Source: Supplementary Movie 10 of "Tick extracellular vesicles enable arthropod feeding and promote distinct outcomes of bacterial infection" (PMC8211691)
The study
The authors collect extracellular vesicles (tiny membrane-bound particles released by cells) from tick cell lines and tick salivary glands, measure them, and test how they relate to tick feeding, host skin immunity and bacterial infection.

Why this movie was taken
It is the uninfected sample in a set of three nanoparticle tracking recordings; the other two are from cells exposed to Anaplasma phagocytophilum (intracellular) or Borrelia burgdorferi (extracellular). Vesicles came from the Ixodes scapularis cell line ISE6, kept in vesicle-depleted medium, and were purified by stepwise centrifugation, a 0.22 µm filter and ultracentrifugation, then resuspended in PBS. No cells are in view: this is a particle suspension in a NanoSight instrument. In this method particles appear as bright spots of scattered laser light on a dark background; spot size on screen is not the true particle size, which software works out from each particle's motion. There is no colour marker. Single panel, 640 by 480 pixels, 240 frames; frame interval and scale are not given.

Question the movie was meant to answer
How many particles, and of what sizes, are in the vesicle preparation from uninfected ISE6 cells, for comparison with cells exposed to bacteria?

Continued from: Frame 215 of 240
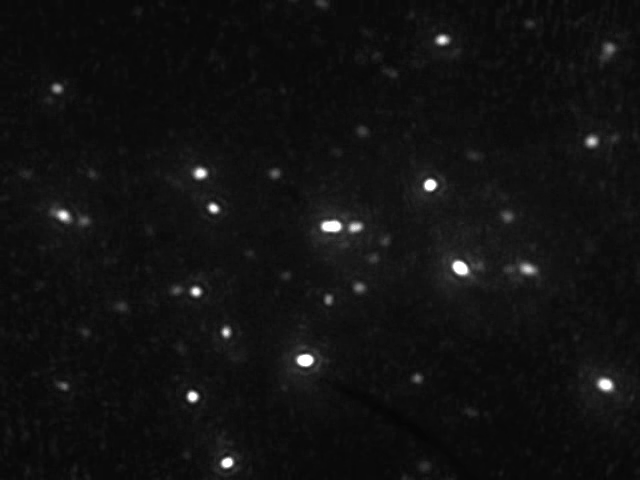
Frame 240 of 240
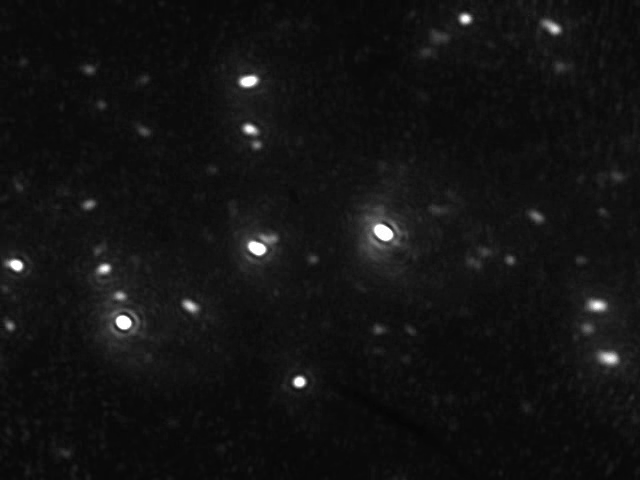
The vesicle suspension keeps drifting and turning over in depth, so the visible population is reshuffled without any sign that the vesicles themselves change. The mid-field scatterer and several other strong ones downstream collapse within about four frames, yet a particle upstream gains a broad halo and remains the strongest to the end. Opposite changes again argue against laser power. Nearer the lower edge, a faint particle brightens, dims for several frames and becomes strong again as it drifts, probably by crossing the laser sheet, though overlap could contribute.

The haloed particle's neighbour first closes in while swinging round from the side toward the downstream end, then pulls ahead to about twice its closest spacing and fades. That parting shows two separate, diffusing particles. True doublets of vesicles small enough to pass a 0.22 µm filter would probably look like single spots, so attachment cannot be judged from resolved pairs.

The movie therefore shows a dispersed, mobile preparation, while size and number still require drift-corrected tracks.

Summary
Tick cells release membrane vesicles, and the particles here, presumably mostly vesicles, have been taken from uninfected ISE6 cells into PBS. They do not propel themselves: fluid flow carries them while water molecules jostle them, and smaller particles diffuse faster. Times are frame numbers because no interval is given. Frame 1 shows a few dozen separate scatterers. They share a steady bulk drift to frame 240 that takes about 85 frames to cross the field, so particles keep leaving downstream and others enter upstream. On top of it each particle takes random steps, about two-fifths of the drift step in each direction, and the spread grows roughly in proportion to time, as diffusion predicts. Neighbours that lead or lag for a few frames do not keep their lead, as around frames 144 and 206–215. Lasting speed differences, such as flow varying with depth, were not detectable and are probably no more than about a tenth of the drift. Particles blend and separate again by frame 119, so overlap explains many close encounters better than fusion. Opposite brightness changes at frames 197–240 probably reflect movement through the laser sheet, since the typical brightness of all particles together stays steady. I saw no sustained clumping or convincing fusion, and no sign that the vesicles themselves changed.

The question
The movie answers it only partly. Counted with one fixed threshold, about 36 clear scatterers are in view on average, ranging from 23 to 52, mostly dispersed and very unequal in scattering. The number changes as particles drift, overlap, fade or disappear in glare, and the whole recording samples only about three fields of fluid. In nanoparticle tracking, particles above threshold are counted but only those followed long enough are sized (PMC3760643), so the short-lived tracks here can enter the count without contributing a size. Converting counts to vesicles per millilitre needs the sampled volume and dilution. Sizes need frame interval, scale, temperature, viscosity and drift-corrected tracks; brightness is an unreliable substitute. The same count averages about 104 in the Anaplasma recording and 23 in the Borrelia one, but without matched dilutions, camera settings and replicates this does not show that either bacterium changes vesicle release.

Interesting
First, scattering strength varies widely, with intense objects at frames 61, 144, 189 and 240. This could mean that ISE6 cells release vesicle subclasses, or that some particles are aggregates or protein, which tracking by scattered light cannot tell apart from vesicles (PMC3760643, PMC11477862). I am confident of the spread but not its cause. Density-gradient fractionation, cryo-electron microscopy and detergent lysis, with vesicle-depleted medium never exposed to cells as a control, would test this.

Second, some neighbours travel together for many frames, but several pairs later part (frames 108, 130, 159 and 231). Pairs seen as two spots are probably unbound, because filtered vesicles in contact would be too close to resolve; true doublets could be hidden among the single spots. My confidence in adhesion is low. Comparing the size distribution across dilutions and after protease or glycosidase treatment would test it.

Third, single particles dim and rebound within a few frames (124, 144). Depth shifts or interference are likeliest, but rotation of non-spherical vesicles or aggregates is possible; confidence is low. Elongated images are weak evidence for shape, because they point mostly along the flow, as motion during exposure would produce. Polarised scattering with depth-resolved tracking, plus cryo-electron microscopy of shape, could separate these.

